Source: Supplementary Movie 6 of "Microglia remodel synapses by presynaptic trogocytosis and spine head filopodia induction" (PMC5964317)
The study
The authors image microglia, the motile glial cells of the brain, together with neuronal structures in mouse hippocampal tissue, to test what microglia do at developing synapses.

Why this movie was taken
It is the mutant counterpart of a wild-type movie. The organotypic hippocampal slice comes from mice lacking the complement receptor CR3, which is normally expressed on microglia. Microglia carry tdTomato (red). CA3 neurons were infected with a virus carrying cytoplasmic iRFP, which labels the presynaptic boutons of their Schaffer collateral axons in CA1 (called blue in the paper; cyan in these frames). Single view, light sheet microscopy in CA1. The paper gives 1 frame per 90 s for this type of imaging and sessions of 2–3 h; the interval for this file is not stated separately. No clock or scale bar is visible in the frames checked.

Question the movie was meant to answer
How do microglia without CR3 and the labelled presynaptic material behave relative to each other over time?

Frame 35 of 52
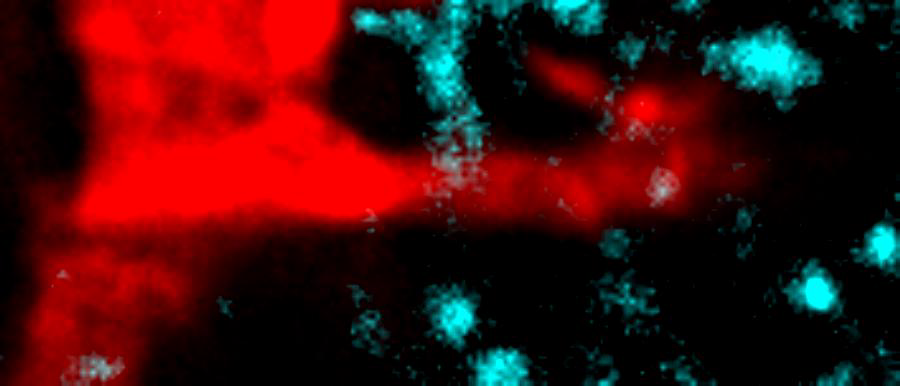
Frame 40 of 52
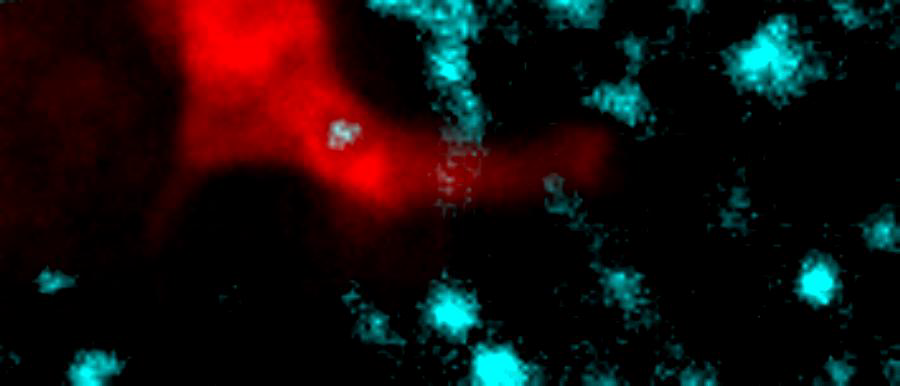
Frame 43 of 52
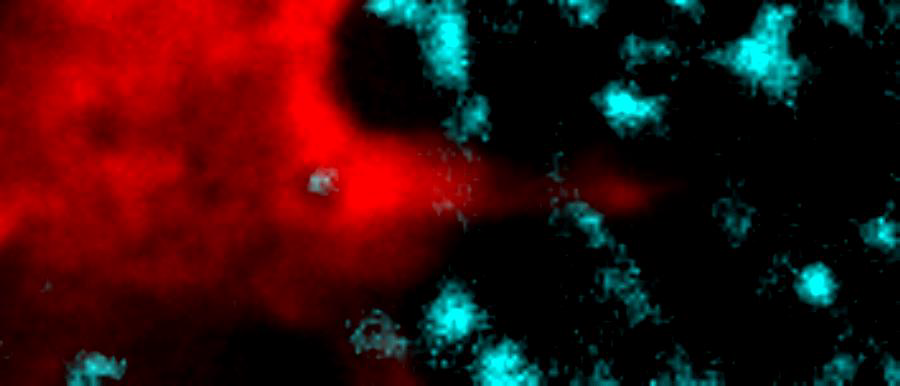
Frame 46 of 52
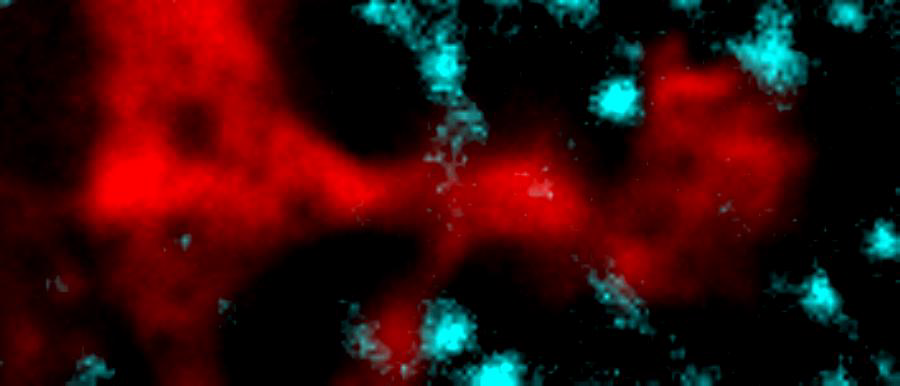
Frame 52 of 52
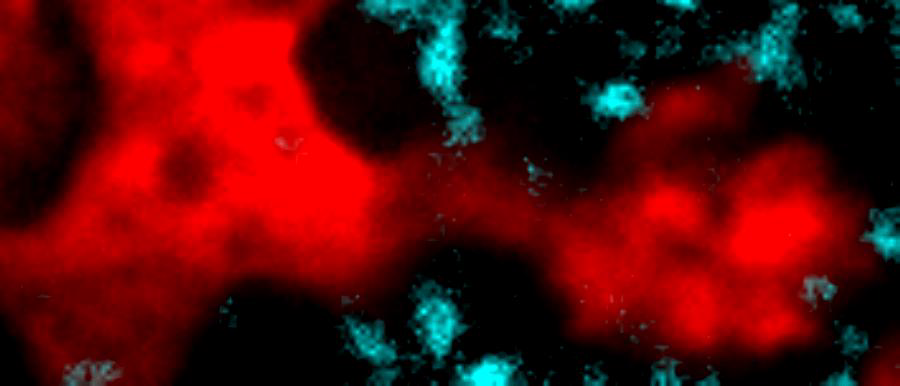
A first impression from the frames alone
A compact iRFP inclusion appears in the mutant microglia and persists as the cell reshapes. Seen: after the bouton at the process edge is gone, a spot lies inside the base at frame 40 and is followed in most later frames, at times in a tdTomato-poor pocket (44, 47). Neighbouring boutons stay put. Inference: presynaptic material was probably internalised without CR3. This bears directly on the question and is notable because CR3 is known to support synaptic uptake in the visual thalamus. The origin is not directly seen, because the spot crosses a large distance between frames 39 and 40 and dense tdTomato could have hidden an older inclusion.

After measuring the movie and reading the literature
CR3-lacking microglia nibbles a bouton, as already published
In one cell lacking the receptor CR3, a labelled spot that probably came from a nerve terminal appears inside the microglia and moves around there, which is the event the authors show in their own Figure 5.

Microglia can bite pieces off nerve terminals, and CR3 was thought to help. The first reader saw a labelled spot appear inside a CR3-lacking microglia and inferred uptake without CR3. What could not be tested comes first: this is one optical plane of one cell, so enclosure in 3D and continuity across the jump from frame 39 to 40 cannot be shown from the movie.

The observation holds. A spot lies in the cell in 13 of 13 frames from 40 to 52, though very faint in two. In a box on the base, iRFP peaks at no more than 23 in 39 of 39 earlier frames and at 172 in frame 40. The base was not always in focus in those frames. Saturated tdTomato carries almost no iRFP, so this is not bleed-through. The spot moves 20-126 px per frame, against a median 5-7 px for boutons.

The source is likely but inferred. A bouton site near (655,178) holds signal in 38 of 38 frames, declining with time, then is empty in 13 of 13 frames from 40. In frames 38-39 a bouton lies displaced on the process. Several measurements count against a simple reading. A neighbouring bouton nearly vanished in frame 38 and came back, so disappearance from this plane is not proof of loss. Total iRFP around the process did not fall. A bright extracellular spot appeared in frames 41-42 and could be released material. The spot's mass swings 12-fold. Red is clearly low at the spot in 8 of 13 frames but not in entry frames 40-42, and fixed boutons show a similar dip at times. I put uptake from this bouton at about 78%.

Wild-type Movie 5 shows the same kind of event, so 1 of 1 opened movies agrees; none was a negative control.

The paper reports it outright. Fig 5b shows this field with arrowheads at times matching frames 37, 38, 39 and 51. The text finds no significant difference in events, latency or inclusions and cites Movie 6. With 8 and 6 cells this does not prove equality, and one cell cannot show CR3 is dispensable. Supplementary Figs 3 and 4 hold no CR3 data. A Xenopus study cites the result and suggests compensation by another receptor; the same laboratory later found no pruning deficit in CR3 KO cortex (PMC10629900, search result in a check, opened).

What is left is the spot's wandering in frames 40-50, which a single plane cannot establish as one object. The finding is real, but not new.

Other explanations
1. An older inclusion entering the plane while the bouton was displaced. About 13%. For: single plane, large brightness swings, base not always in focus. Against: timing; box peak at most 23 in 39 of 39 earlier frames.
2. The bouton recoiled or was released outside the cell, and the spot is unrelated. About 6%, overlapping rival 1. For: a bright extracellular spot at (622,258) in frames 41-42 (signal 43 to 165, then 120, then 42) and recovery of the upper neighbour. Against: it does not account for the spot.
3. A bouton above or below the cell, or in a fold of its surface. About 2%. For: red is also low at some fixed boutons (ratio below 0.75 in 5 of 18 frames for the lower-left bouton, 1 of 6 and 4 of 8 for two others; against 9 of 13 for the spot), so the dip alone does not prove enclosure. Against: long excursions in the cell.
4. Bleed-through or autofluorescence. About 1%. Against bleed-through: saturated red carries 0.08 iRFP; excitation alternated between 561 and 638 nm. Autofluorescence at 638 nm was not tested.

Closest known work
PMC5964317 (source, opened): the same event and conclusion; nothing in the finding is left as new, only the unplotted wandering of the spot. PMC7963485 (opened, passages): axon trogocytosis in living Xenopus; cites the lack of a deficit in CR3 KO and suggests compensation, for example by CR4; differs in species and in finding that complement regulators affect trogocytosis. PMC10629900 (opened, passages): same laboratory; CR3 KO mice show no deficit in synaptic pruning or axon elimination in developing cortex; differs in tissue and readout. PMC3528177 (visual thalamus study, recalled) could not be opened.

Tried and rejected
Bleed-through (0.08 iRFP in saturated red). An in-plane inclusion in the base box before frame 40 (peak at most 23 in 39 of 39 frames). Bleaching or focus as the cause of the empty bouton site (most controls near earlier levels in frames 40-46; the big bouton is lower, 763 to 712, and cyan falls in 47-52). Repeated frames (consecutive frames differ by at least 9.6 grey levels). Red-poor pocket as proof of enclosure: dropped, since fixed boutons sometimes show it. Steady bouton signal before uptake: dropped, since it declines. Not excluded: out-of-plane inclusion, extracellular release.

